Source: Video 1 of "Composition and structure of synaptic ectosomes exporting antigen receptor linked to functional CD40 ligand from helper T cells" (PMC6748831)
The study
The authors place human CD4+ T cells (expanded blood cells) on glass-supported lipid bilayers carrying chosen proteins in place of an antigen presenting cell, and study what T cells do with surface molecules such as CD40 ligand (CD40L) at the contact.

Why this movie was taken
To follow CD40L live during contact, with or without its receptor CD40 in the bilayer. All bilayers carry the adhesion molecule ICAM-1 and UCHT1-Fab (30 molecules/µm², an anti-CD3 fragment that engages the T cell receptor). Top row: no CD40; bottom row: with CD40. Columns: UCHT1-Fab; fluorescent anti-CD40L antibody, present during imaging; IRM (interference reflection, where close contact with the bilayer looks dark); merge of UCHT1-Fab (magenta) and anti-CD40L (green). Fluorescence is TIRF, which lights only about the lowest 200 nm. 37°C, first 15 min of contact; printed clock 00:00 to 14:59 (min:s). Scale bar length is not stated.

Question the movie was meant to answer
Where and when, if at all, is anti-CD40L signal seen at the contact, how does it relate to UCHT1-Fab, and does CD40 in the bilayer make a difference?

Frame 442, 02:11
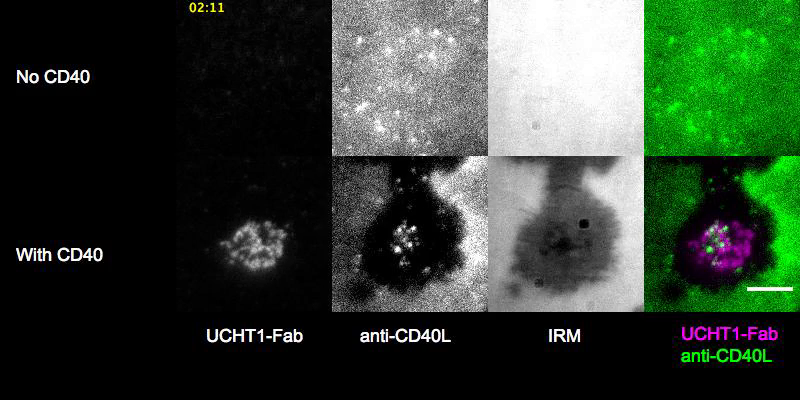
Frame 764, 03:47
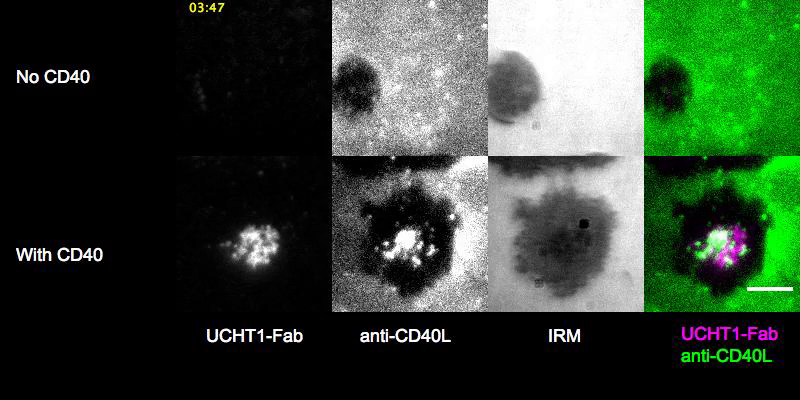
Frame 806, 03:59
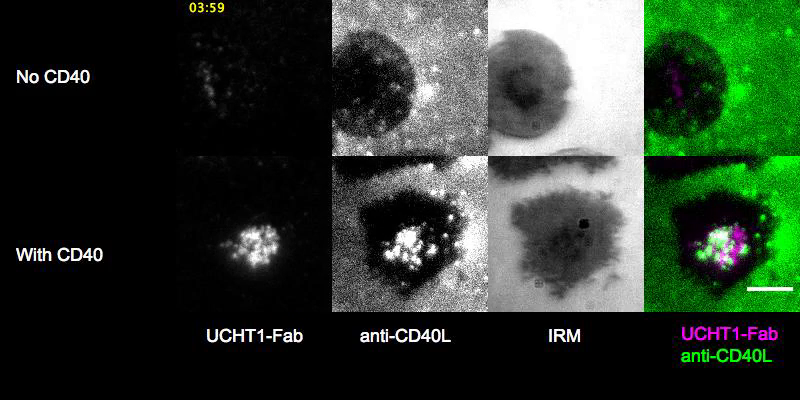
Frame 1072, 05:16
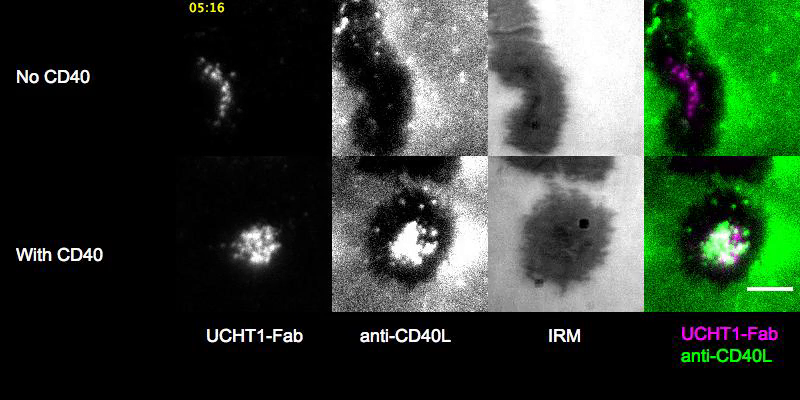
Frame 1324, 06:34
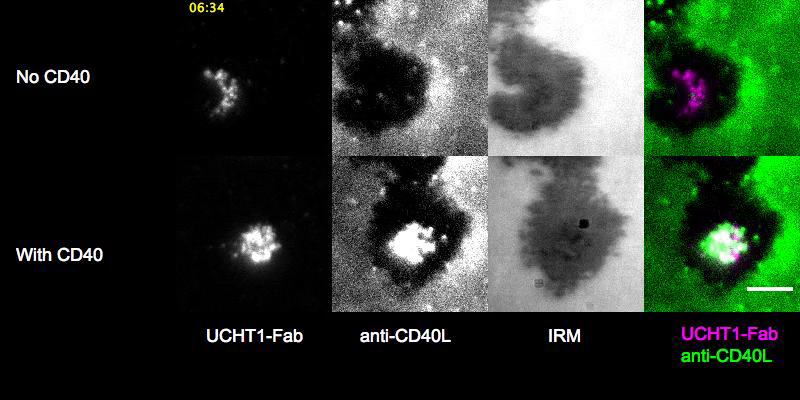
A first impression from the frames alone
Receptor clustering builds a lasting CD40L centre only in the cell facing CD40. Frames: with CD40, anti-CD40L puncta gather near the centre from about 00:43-01:14, dominate by 03:47 and persist to 14:59. Without CD40, UCHT1-Fab clusters are held for about 11 min, yet only a few weak puncta appear there. Inference: receptor engagement alone does not retain CD40L at the contact, and CD40 captures or holds what is exposed. Caveat: one main cell per condition, and free antibody is excluded from the cleft.

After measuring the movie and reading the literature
CD40 gathers its T-cell ligand centrally
In this movie the one helper T cell facing CD40 builds a lasting central patch of CD40 ligand within minutes while the one cell on a CD40-free surface collects triggered receptors but almost no ligand, a result the authors took the movie to show and measured in many cells.

What cannot be tested here comes first: the movie has one scored cell per condition, no other movie repeats live CD40L staining with and without CD40, and no binding-dead CD40 or CD40L-deficient cell was imaged. The movie alone shows association, not cause.

A triggered helper T cell exposes CD40 ligand (CD40L), the signal it gives to B cells and dendritic cells. Does triggering alone hold CD40L at the contact, or is the partner's CD40 needed?

The observation is real: 1 of 1 cell with CD40 and 0 of 1 without builds a lasting centre. Aligned by contact age, anti-CD40L under the UCHT1-Fab patch on CD40 exceeds the rest of the contact from 2.2 min onward and reaches 161 grey levels at 5 min and 194 at 10 min, partly saturated. Without CD40 it stays at 4-24 and exceeds the rest of the contact in 8 of 344 frames. The first puncta gather before 2 min, but the mean patch signal does not rise until later.

The CD40-free cell engages about 2.6-fold less UCHT1-Fab, so I compared pixels of equal UCHT1-Fab brightness at equal age. At 5 min they read 8-14 without CD40 and 82-213 with it; at 1 min there is no difference. Backgrounds overlap and the channels are uncorrelated early, so scaling and bleed-through do not explain it.

Other movies fit. CD40 collects at the patch in 3 of 3 Video 3 cells late. A compact CD40L mass is seen in 3 of 3 Video 2 cells with UCHT1-Fab plus CD40, and 0 of 3 with UCHT1-Fab alone, which keep scattered basal puncta.

The paper supplies the numbers of cells: a density series from five donors (Figure 1B), fixation and permeabilisation (Figure 1F-G), a multi-cell field and isotype control (Figure 2 supplement 5), and bead transfer in which CD40L rises with CD40 while TCR does not (Figure 2C).

Some results narrow the claim. By eye the gap is about 30-fold live but about 6-fold after permeabilisation, so live antibody probably exaggerates it. CD40-free contacts keep some CD40L, and agonist peptide-MHC alone raises it (Figure 3B). The fair wording is 'retains little, and not at the centre'.

The text states the finding outright and cites an earlier paper for it. A later bead study that I opened in part agrees. It is confirmed and not new.

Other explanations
1. Live antibody cannot reach CD40L under the CD40-free cell. For: antibody is excluded from both clefts. By eye, Fig 1B live is about 165 against 5,000-6,000 (about 30-fold) but Fig 1G permeabilised is about 1,500 against 9,700 (about 6-fold), in different units. Against: the difference remains after permeabilisation, and the +CD40 cleft excludes antibody too yet fills. Contributes to size about 0.6; sole cause about 0.03.
2. Weaker or younger TCR engagement in the CD40-free cell. For: about 2.6-fold less integrated UCHT1-Fab. Against: the difference stays at matched age and matched local UCHT1-Fab brightness; in Fig 2C TCR transfer is flat while CD40L rises. Matching pixels does not match total signalling, so one-cell variation is excluded only by the figures. Sole cause about 0.03.
3. Optical artefact. Against: no early channel correlation, overlapping backgrounds, saturation only understates; isotype blank in Fig 2-supp 5A. About 0.01.
4. Antibody cross-linking makes the patch. Against: absent without CD40; staining after fixation gives the same pattern. About 0.03.

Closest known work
PMC6748831 (source, opened): the same finding, same movie, quantified; nothing is left as new beyond the frame-by-frame timing (about 2.2 min).
PMC9203538 (opened as passages): nearest other paper. Same: anti-CD3 Fab, ICAM-1 and CD40 beads receive a CD40L 'synaptic stamp'; its introduction says transfer is contact-, CD40- and antigen-dependent. Differs: beads and vesicles; no planar live -/+ CD40 pair in the passages read.
PMC5638602 (opened as passages): Th2 cells deliver preformed CD40L to antigen-presenting B cells; no CD40-free bilayer in those passages.
Papa et al. 2017: known only through the source's citation; not found in my searches, not opened.

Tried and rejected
Display scaling, bleed-through, contact age and local UCHT1-Fab amount do not explain the contrast. The reader's refutation (equal CD40L after permeabilisation) fails in Fig 1F-G. A check returned nothing and was rerun as a check. My first draft said the CD40-free patch was always below the rest of the contact; a check corrects this to all but 8 of 344 frames. In Video 3 the early window gives no UCHT1-Fab mask for cell 1 and almost no CD40 excess for cell 2 (151/145); only the mid and late windows show 3 of 3.

